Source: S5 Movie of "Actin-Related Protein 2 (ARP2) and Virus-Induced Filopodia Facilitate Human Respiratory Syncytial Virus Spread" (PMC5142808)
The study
The authors knock down ARP2, a subunit of the actin-nucleating ARP2/3 complex, in human lung epithelial A549 cells, infect them with RSV, and test whether this changes infection and cell behaviour.

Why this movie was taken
It is the infected, control-siRNA condition in a set of four (siControl or siARP2, mock-infected or infected). A549 cells stably expressing LifeAct-TagRFP (red, binds F-actin) were transfected with a non-targeting siRNA for 48 h, then infected with RSV-GFP at a low dose (MOI 0.1). Green is GFP made from an extra gene in the virus, so it marks cells expressing viral genes. Single panel, live confocal imaging, sparse culture, about one frame every 6 min, starting 24 h after infection. The printed clock runs from 0:00:00 to 20:06:34 (h:min:s), although the caption says 24 to 48 h after infection. The coloured bar belongs to the time display. Scale bar 40 µm.

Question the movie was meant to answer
How do the shape, F-actin, movement and GFP signal of infected and uninfected cells behave over time when ARP2 is not knocked down?

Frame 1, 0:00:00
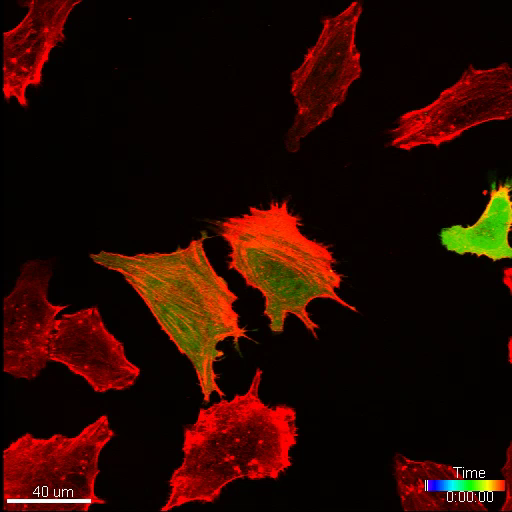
These A549 lung epithelial cells crawl by remodelling actin: ARP2/3 nucleates branched filaments that push out broad, sheet-like edges, while unbranched bundles form filopodia and contractile stress fibres that pull against adhesions. RSV replicates in the cytoplasm, where its own polymerase transcribes the viral genome, including the added GFP gene, so GFP reports viral gene expression rather than virus particles. With ARP2 left intact, the movie asks how infection alters actin, shape and movement, and whether GFP later appears in new cells.

At 24 h after infection, viral expression is established in only a few cells, as expected from the low dose. The cell near the right edge expresses GFP strongly and is small and compact; two neighbours in the centre express it weakly, and the spindle-shaped cell above them shows only a trace, about twice the background of the other cells. These different levels perhaps reflect infections that began at different times or progress at different rates. The two central cells are well spread, carry prominent parallel stress fibres, and extend fine spikes and long tapering processes; one also has a dense actin-rich margin on one side. Most GFP-negative cells show cortical actin and scattered puncta with fewer thick cables, although some have fibres and spiky edges too. This difference could reflect infection or ordinary cell-to-cell variation, and GFP-negative cells may still be in early infection. Movement cannot be judged yet.

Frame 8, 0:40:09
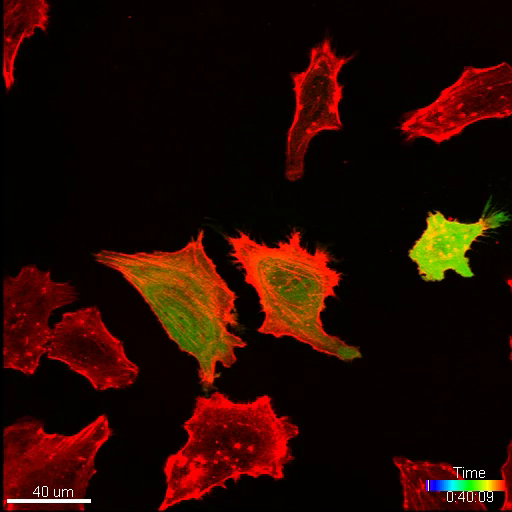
Infected cells are now visibly crawling, whether their GFP is strong, weak or barely detectable, while the clearly GFP-negative cells mostly ruffle in place. The strongly GFP-positive cell travels roughly 15 µm into the field, broad end first; behind it a tethered tail and a fan of GFP-containing spikes remain, probably retraction fibres over adhesions that have not yet released. Actin puncta also become more prominent in it.

The right-hand central cell reorganises into a single axis. Its thin lower processes withdraw, a blunt lobe appears by about 11 min, and this lengthens into one process filled with GFP-containing cytoplasm. Meanwhile its dense actin margin pulls inward, so that margin is now retracting, probably by actomyosin contraction, and many of its spikes may be retraction fibres. Its neighbour adds small lobes but barely moves.

The upper cell, whose trace of GFP persists and edges up, moves comparably far toward the central pair. Its rise is small enough that the cell's compaction could explain much of it. No other cell gains GFP.

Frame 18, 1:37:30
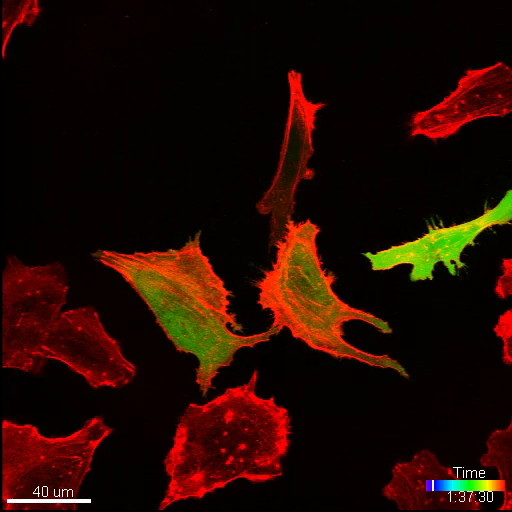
The GFP-positive cells now send out long cytoplasmic processes and switch the direction of protrusion within minutes. The strongly expressing cell first draws in its tail and pushes blunt lobes further into the field. After about 1:20 it also re-extends the opposite way, stretching more than 70 µm, so its advance was not a committed polarity.

The right-hand central cell grows a second tapering process beside the first. Around 1:09 its dense upper margin throws out a broad GFP-containing sheet, probably ARP2/3-driven; that margin is therefore not simply a retracting rear. By 1:20 the sheet meets the upper cell and becomes narrower and spiky, as in contact inhibition of locomotion. The upper cell elongates and keeps extending a thin tip alongside it. The left central cell's new process reaches its neighbour too.

The upper cell's GFP is now more than twice its starting level. Part of the gain up to 1:09 comes with compaction, but it stays bright as the cell stretches out again, so viral expression is probably rising. GFP was present before this contact, which points to an earlier infection rather than transfer from its neighbour here.

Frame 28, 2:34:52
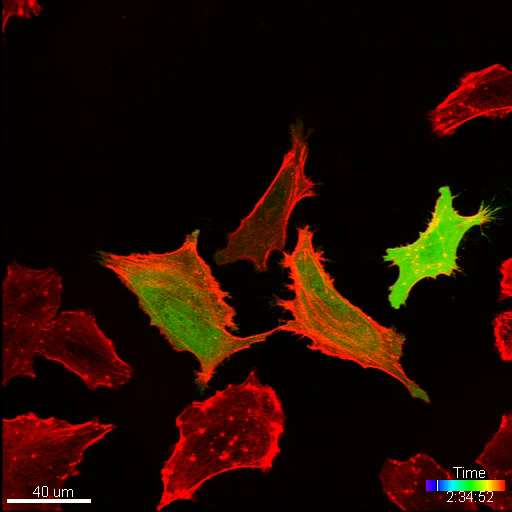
The infected cells keep protruding actively, but only some of this becomes directed movement. The strongly GFP-positive cell swings its axis by roughly a right angle: a lobe emerges on one flank by about 1:49, another on the opposite flank by 2:06, and the old front thins to a spike and withdraws. Its long tail then recoils into a fan of GFP-containing retraction fibres. Competing fronts leave its body with little net displacement.

The right-hand central cell fills the gap between its two processes with cytoplasm by about 2:06, making one broader front, probably by ARP2/3-driven spreading. Its upper end narrows while stress fibres run along its length, so that end now behaves as a rear. The upper cell draws in its top, broadens its lower end and turns it away, so the two separate, consistent with contact inhibition. It later re-extends upward. Its GFP has risen by a further third over this hour, to about three times the starting level, and the signal extends into the new lobe, so viral expression is climbing although still faint.

A thin bridge still links the two central cells.

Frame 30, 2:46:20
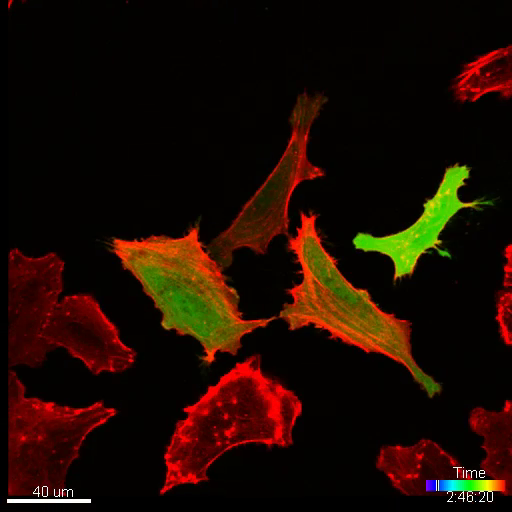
Infected and uninfected cells both remodel across this gap, judged against neighbours because the whole field jumps about 7 µm. The image at 2:40 repeats the previous one and the frame spacing changes afterwards, so recording was probably interrupted; neither the order of events nor their true speed can be read from this step. One of the strongly GFP-positive cell's competing fronts now gains ground: the lobe facing the central cells lengthens by about 15-20 µm and the far end broadens, while the lower lobe shortens and the retraction-fibre fan shrinks. The body narrows, as if cytoplasm and membrane were being redistributed between fronts.

The upper cell stretches at both ends, fanning out at its top while its lower lobe reaches the left central cell; its GFP stays faint. The right central cell's spiky margin becomes more lobed, suggesting branched-actin spreading between filopodia, and the bridge between the two central cells thins.

The GFP-negative cell below them pushes a sheet beyond its dense actin band and draws in its concave rear, so polarised protrusion needs no detectable viral expression. No new cell shows GFP.

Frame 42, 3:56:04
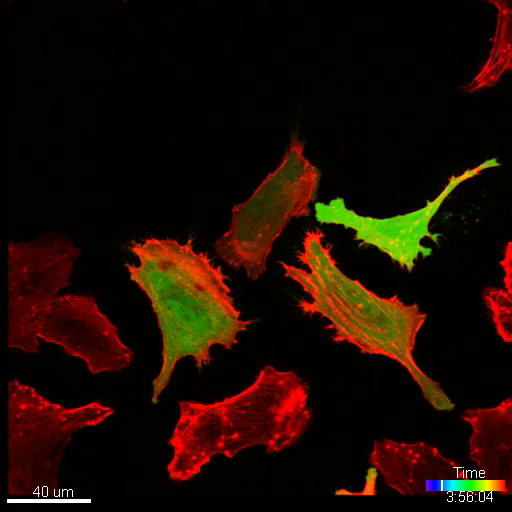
The strongly GFP-positive cell favours one front for now. It advances its lobe about 20 µm to the upper cell's flank while the opposite end thins into a long tail. Its lower lobe extends, withdraws and extends again within about 50 min, so side protrusions remain unstable.

The upper cell releases its rear in stages that speed up: its long top process narrows and holds until 3:33, slips about 10 µm by 3:44, then recoils a further 20 µm by 3:56, leaving retraction fibres. This suggests tension that first strained and then broke its adhesions. Its GFP rises by about half while its body shortens; thickening may add to this, but the signal was already creeping up while the cell was still long.

The bridge between the central cells breaks between 3:09 and 3:21. The left one then grows a tail-like process from its lower side; the right one creeps along its axis as its rear margin splits into spiky prongs.

The GFP-negative cell below also repolarises, its convex front becoming concave. A GFP-positive process enters at the bottom edge by 3:44, indicating immigration, not newly seen infection.

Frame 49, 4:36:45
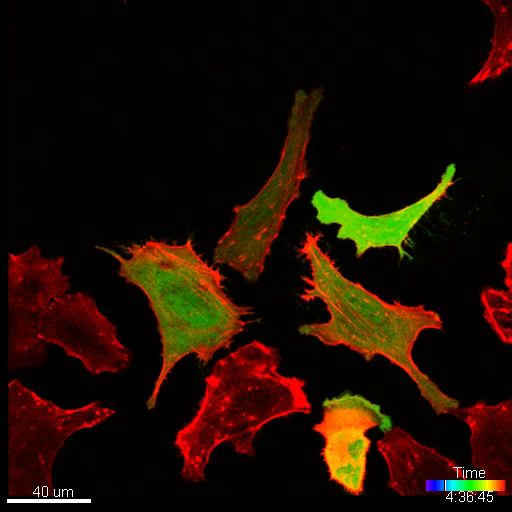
A GFP-positive cell now crawls fully into the field from below, the most directed migration so far by an infected cell: its front advances about 40 µm in 40 min. It spreads a ruffled, fan-shaped sheet, consistent with ARP2/3-driven protrusion, ahead of an actin-rich band. The sheet is rich in GFP but weak in LifeAct, perhaps because its actin is sparse.

The GFP-negative cell beside it repolarises just as quickly. By 4:07 a faint sheet emerges from its concave upper edge, then widens and gains actin, while its old front condenses into a dense, contracting corner.

The upper cell regrows its recoiled end by about 25 µm and thins, yet keeps its GFP. It is now clearly brighter than when it was last this elongated about an hour earlier, so the earlier gain was not just thickness: viral expression is rising.

The strongly GFP-positive cell's fronts compete again: the one at the upper cell's flank shrinks by 4:13, then regrows, while its tail recoils and later forms another blunt tip.

No resident cell newly shows GFP.

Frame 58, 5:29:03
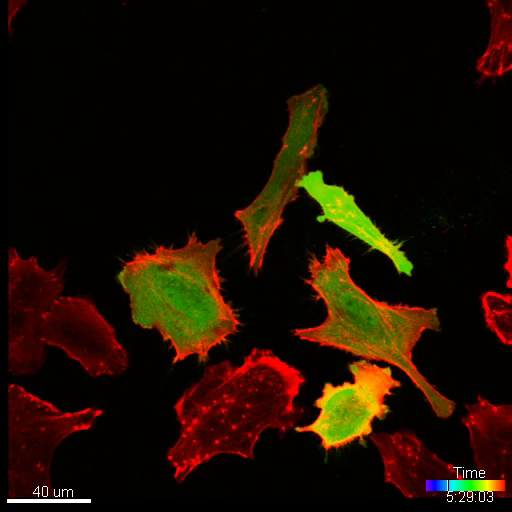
The incoming infected cell advances by repeated cycles of protrusion and collapse rather than with one stable front. Its GFP-rich sheet shrinks to corner remnants by 4:48 and is gone by 4:54, leaving actin-rich prongs. A second broad sheet forms by 5:11, turns toward one side and has largely collapsed by 5:29. Its rear follows, so the body still gains roughly 20 µm. ARP2/3-driven spreading probably alternates with actomyosin retraction.

The left central cell probes similarly: a small bud at 4:54 becomes a thin process reaching toward its right neighbour by 5:00, then withdraws. Its lower tail retracts between 5:11 and 5:23 while a lobe spreads on the opposite flank.

The strongly GFP-positive cell recoils its long tail by 4:48 and reaches the upper cell by 5:11; a blunt rear tip has regrown by 5:23. The upper cell's lower lobe becomes spiky and tapers while its top broadens, suggesting reversal.

The GFP-negative cell spreads past its dense corner and fills in its concave lower edge. No resident newly shows GFP.

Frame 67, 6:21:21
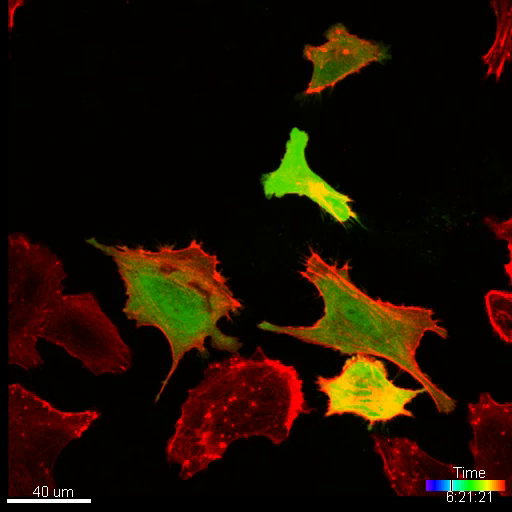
The upper infected cell completes the reversal suspected earlier: its lower end narrows to a tail by 5:34, then recoils more than 40 µm by 5:40, probably as actomyosin tension overcomes its adhesions. It then crawls away behind a fan-shaped front, its body moving roughly 60 µm overall and becoming compact, so infection has not prevented fast, directed migration.

The strongly GFP-positive cell follows, meeting that retreating rear repeatedly: a small gap opens around 6:04-6:10, but its new lobe touches the other cell's stretched tail again at 6:15. By 6:21 the tail has recoiled and the two are apart, while the pursuer keeps two lobes and its actin-rich rear shortens.

The incoming infected cell stalls beneath the right central cell, throwing sheets to opposite sides at 5:34 and 6:10 and losing each within about 12 min; crowding by neighbours may block its advance.

The left central cell keeps a long, thin lower tail from 5:58, while its process toward its neighbour is brief and a blunt bud grows below it.

The GFP-negative cell becomes crescent-shaped again, so rapid remodelling is still not exclusive to GFP-positive cells. No resident newly shows GFP.

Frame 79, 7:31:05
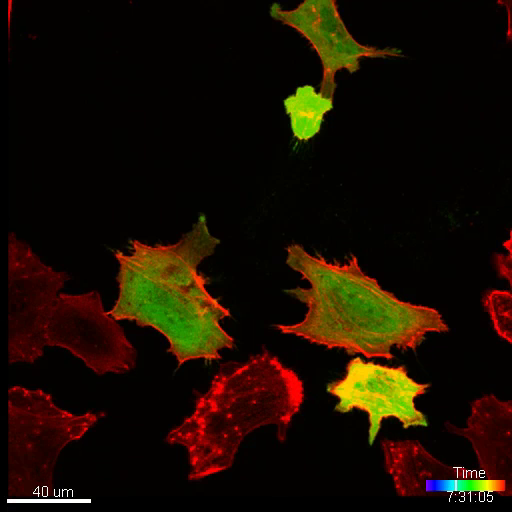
The strongly GFP-positive cell converts competing protrusions into a fast relocation. Its actin-rich rear pulls in by 6:33, leaving retraction fibres, while the cell spreads lobes back toward the central cells. By 7:08 it is drawn out along one axis with a blunt tip at each end. The far end then becomes a broad front and the near end an actin-lined tail. Between 7:19 and 7:31 that tail recoils about 50 µm, probably as contractile tension breaks its adhesions, and the cell ends up compact.

It meets a new trailing process of the upper cell, which has moved further away and spread. That cell's GFP now looks stronger although it is less compact, favouring increased viral expression over simple thickening.

The right central cell's long lower tail retracts around 7:00, and its body broadens. The left one's thin process nearly touches it at 6:44, then withdraws; by 7:31 a sheet emerges from its upper edge.

The incoming cell still probes without travelling far. No resident newly shows GFP.

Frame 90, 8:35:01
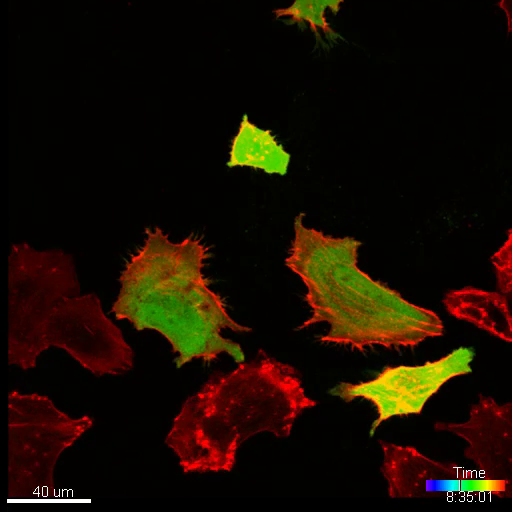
The strongly GFP-positive cell repolarises repeatedly, consistent with contact inhibition followed by unstable front selection. By 7:42 it has parted from the upper cell and carries a broad front on the opposite side, its old contact end now a tapering, actin-rich rear. It stretches by 7:54, then pulls that rear in by 8:05 while a second lobe opens up. This lobe becomes the front by 8:11, and the former leading end is drawn in by 8:23, leaving retraction fibres. By 8:35 a blunt lobe faces back again, so rapid protrusion yields only about 30 µm of net travel.

The upper cell recoils its long side process between 8:11 and 8:23 and mostly leaves the field; the part that remains is at least as GFP-bright as before, so viral expression is not falling.

The incoming infected cell loses its lower spike, then from 7:54 favours one end, elongating past the right central cell; its stall may be ending. The left central cell turns its upper process into a broad, spiky margin.

GFP-negative cells remain active too: one disperses its dense actin edge into clusters, while another pushes in about 20 µm from the right. No resident newly shows GFP.

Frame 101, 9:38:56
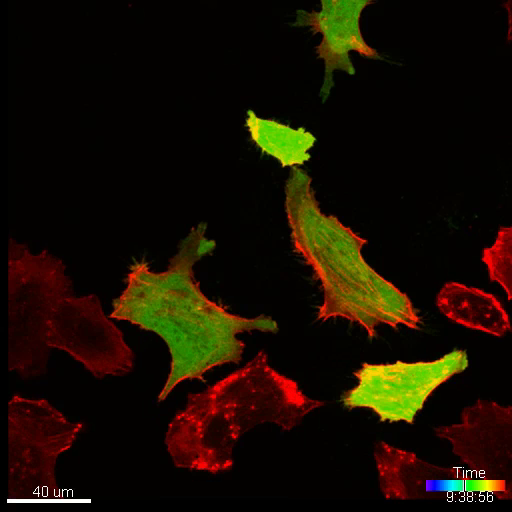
The strongly GFP-positive cell and the right central cell now meet, part and meet again, consistent with contact inhibition that turns the smaller cell only briefly. The smaller cell advances and releases its rear, leaving retraction fibres by 8:58, when it reaches its neighbour's upper tip. By 9:15 it has backed off, with fibres now on the contact side; by 9:39 they are again touching or nearly so. The larger cell extends its spike about 20 µm into a blunt process while its opposite end draws in about 10 µm, so the end that behaved as a rear earlier now leads.

The left central cell grows a lower tail by 8:46, buds toward its neighbour from 9:15, then pushes out a roughly 20 µm upper process after 9:27. Its tips are GFP-rich but LifeAct-poor, probably newly protruded cytoplasm with sparse actin.

The incoming cell broadens in place, so its stall was not ending. The GFP-negative cell below gathers its actin clusters into a dense edge again. No resident newly shows GFP.

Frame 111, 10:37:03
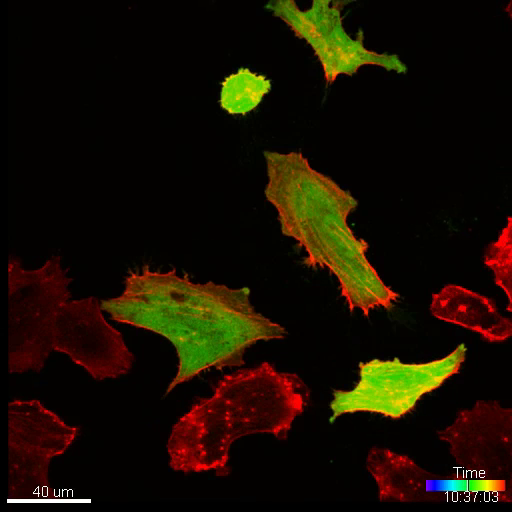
The strongly GFP-positive cell and the right central cell resolve their contact by moving apart in sequence, supporting contact inhibition. By 9:50 the smaller cell pushes a bud from the side away from the contact, while the contact end narrows into an actin-rich rear with fibres. It is free by 10:07, yet briefly re-extends alongside its neighbour by 10:19, then recoils about 20 µm by 10:25 and ends up almost round. Net travel is roughly 30 µm. Strong GFP persists, so rounding probably reflects lost adhesion and contraction, though longer-lasting rounding could mean cytopathic change.

The right central cell then widens its narrow tip into a broad, probably ARP2/3-driven front and draws in its opposite end by nearly 20 µm, becoming a clearly polarised migrator with stress fibres along its axis.

The upper cell re-enters, grows a side process, and recoils its lower one after 10:25. The left central cell replaces its upper process with a broad, spiky margin. The GFP-negative cell below again scatters and regathers dense edge actin. No resident newly shows GFP.

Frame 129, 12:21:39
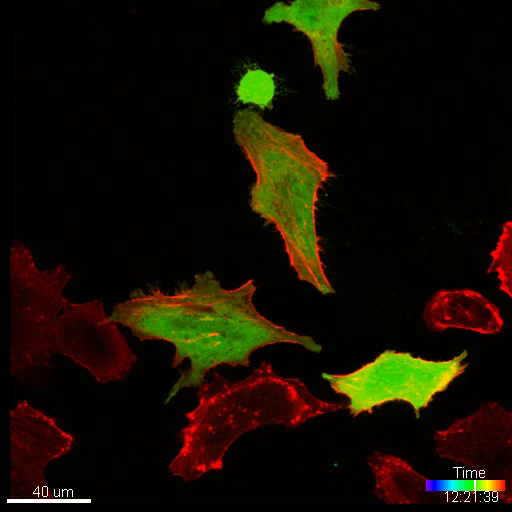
The strongly GFP-positive cell first undoes its rounding, then rounds again for longer. It pushes out a lobe by 10:54 and spreads into a triangle by 11:12, so the earlier rounding was reversible. By 11:29 it is compact again and remains so through 12:21, about 18 µm wide and ringed by GFP-containing retraction fibres. It has probably released most adhesions while staying tethered; mitotic rounding or cytopathic change could both do this. It has not divided, and persistent GFP suggests its membrane is intact.

The right central cell advances its tip about 20 µm to this cell's base. Its rear draws in by a similar distance by 11:29, but then puts out a new GFP-rich, LifeAct-poor sheet by 11:47 that tapers into a process, so its polarity was less settled than I suggested.

The incoming cell still only swaps its corners. The upper cell pulls back, then sends a process down again. The cell below repeatedly probes toward the incoming cell, and its interior GFP edges up by nearly half over its own early level while other GFP-negative cells stay flat or dim. This may be the first sign of viral expression in a resident that lacked it, though the signal is still very faint.

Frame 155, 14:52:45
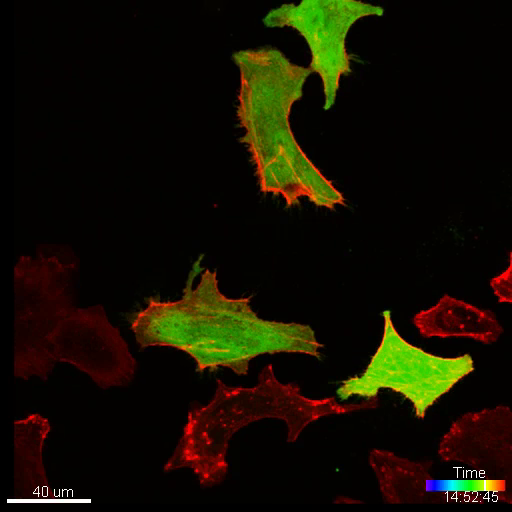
The strongly GFP-positive cell dies by rupture after about an hour of rounding. It is still round at 12:28, swells and throws out large blebs by 12:33, and at 12:39 is a pale balloon with less than half its earlier GFP and LifeAct clumps at its base. By 12:45 only LifeAct-containing fragments remain, nearly cleared by 13:14. Swelling with loss of soluble GFP indicates lysis rather than mitosis or intact detachment. RSV can trigger late necroptosis in airway epithelial cells [PMC12698537], but the pathway, and whether infection caused this death, are not reported here.

The right central cell then crawls through the vacated space. Its rear process thins into an actin-rich tail by 12:45 and recoils by 13:14, probably as contraction breaks adhesions. The front gains about 30 µm and widens, touching or nearly touching the upper cell by 14:53. That cell's GFP looks brighter, consistent with continuing viral expression.

The incoming cell slowly grows a thin upper process from 13:14, with concave edges between anchored corners, but hardly travels. The left central cell withdraws its lower tail by 12:45 and extends an upper process by 14:29. The cell below reaches about twice its early GFP, evenly through its body, so it is probably beginning viral expression.

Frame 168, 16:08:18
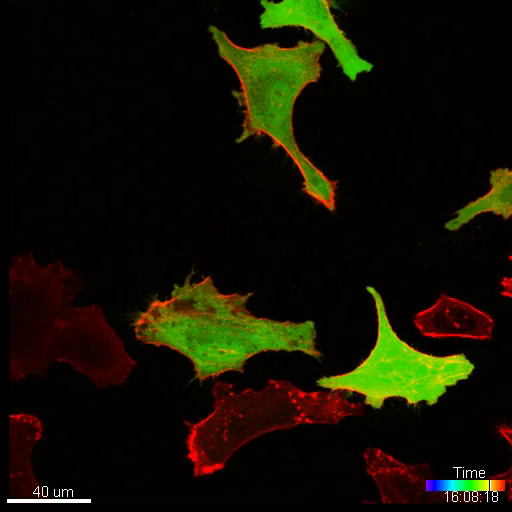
The right central cell pulls itself into a front-rear shape without yet freeing its rear. Its wide lower end narrows and, by 15:45, is a long actin-edged tail, while cytoplasm gathers behind a broad front that sends out a roughly 10 µm horn. The tail tip stays put, so adhesions there probably resist contraction, as before earlier recoils.

The incoming infected cell repeatedly rebuilds one corner: a GFP-rich lobe at 15:16 collapses to an actin-dense prong by 15:27, re-spreads by 15:45 and collapses again by 15:56, suggesting alternating protrusion and contraction. The lobe comes close to the left central cell's hooked tip at 15:16, but the later collapse occurs without clear contact with it, so contact inhibition by that cell alone cannot explain it. Its upper process slowly lengthens.

The upper cell withdraws one process and extends another after 15:45. The cell below thickens its thin arm, which lies against the incoming cell's corner, while its opposite end condenses into an actin-dense edge. Its interior GFP keeps climbing, to more than twice its early level, including at the end far from GFP-bright neighbours, so this is not their glow.

Another GFP-positive cell enters from the right from 15:16, already expressing; apart from the cell below, no resident newly shows GFP.

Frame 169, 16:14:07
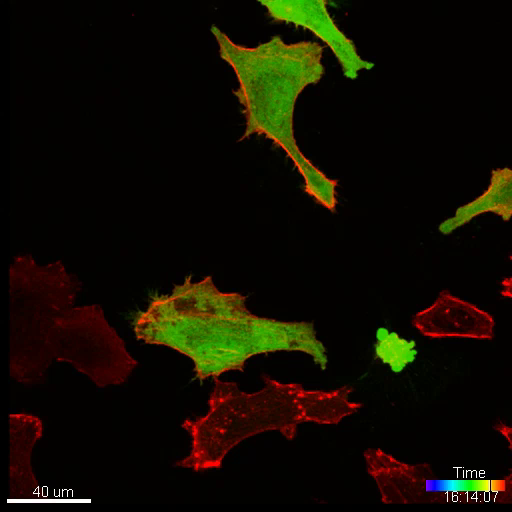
The incoming infected cell collapses within one 6 min interval: a flat cell spanning about 70 µm becomes a blebbing ball about 20 µm wide. All its corners and its long upper process are lost together, unlike its earlier local retractions, suggesting whole-cell actomyosin contraction and widespread adhesion failure. Faint GFP-containing strands remain in its former footprint, probably retraction fibres. The blebs are rounded, GFP-filled and poor in LifeAct, as expected where cytoplasmic pressure lifts membrane off the cortex. Retained GFP argues against gross membrane rupture so far.

Unlike the cell that swelled and lost its GFP earlier, this one shrinks and stays bright. Such blebbing can precede apoptosis, perhaps through caspase-activated ROCK, or be a reversible burst of contraction; one frame cannot tell which, and infection is not proven to be the cause.

Next to the vacated space, the left central cell bends its tip downward by several micrometres, while the nearby end of the faintly GFP-positive cell below becomes spikier and richer in actin clusters, possibly responding to lost contact. The right central cell's tail stays anchored. No further resident newly shows GFP.

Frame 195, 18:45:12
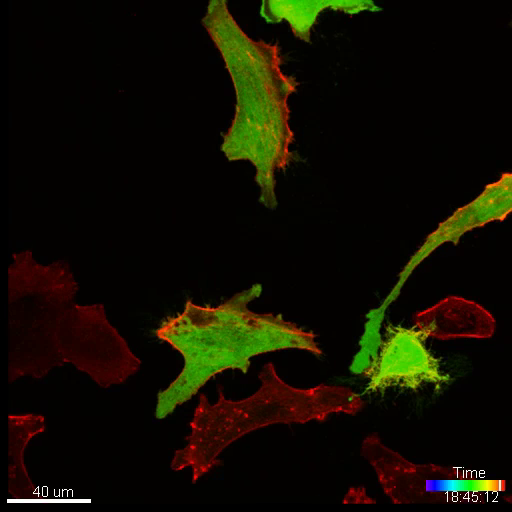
The incoming infected cell survives its collapse. Its blebs are gone by 16:31, leaving a smooth sphere with a LifeAct-rich cortex, as expected once cortical actin reassembles beneath the membrane. Short spikes appear by 17:06, and by 17:53 it is an angular body with a dense, branched, actin-rich fringe, perhaps rebuilding adhesions along its retraction fibres. It regains only about a third of its former spread area and has not divided.

The newest infected cell shows the most persistent protrusion: its process advances about 80 µm past the recovering cell. The GFP-rich, LifeAct-poor tip forks by 18:22, then keeps the branch beside that cell.

The right central cell draws in its tail by about 20 µm by 17:06, then protrudes a new process from the same end by 17:29 while stretching upward, so releasing the rear did not fix its polarity. The left central cell steadily lengthens a lower lobe as its opposite side retracts.

The cell below climbs to more than two and a half times its early GFP, consistent with slow viral expression; the GFP-negative cell to the right stays dark although the recovering cell's spikes reach it.

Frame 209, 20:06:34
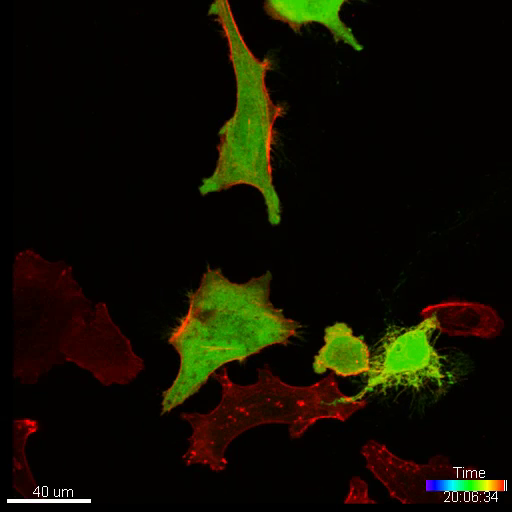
The newest infected cell converts its long process into whole-cell migration. Cytoplasm flows forward and thickens the process until 19:14, when its tip meets the cell below. By 19:26 its rear has entered as a tapered, actin-rich tail, then recoils about 50 µm by 19:32, probably as contraction breaks adhesions. A faint GFP-containing trail, probably retraction fibres, remains. The compact cell throws GFP-rich lobes toward the left central cell by 19:55.

The recovering cell stays compact, its branched fringe persisting; its thread lengthens over the cell below. That cell's own diffuse GFP is now nearly three times its early level but began rising hours before this thread formed, so the thread is not its source.

The right central cell loses its lower process by 19:26, regrows two by 20:06, and narrows its upper end. The left one fills out its upper margin, becoming polygonal with stress fibres.

Over 20 h, one resident that began without detectable GFP became faintly positive, and the upper cell went from a trace to bright. Neither reveals whether virus spread from a neighbour or a slow earlier infection surfaced. Infected cells stayed motile with ARP2 intact; ARP2's role needs the knockdown comparison.

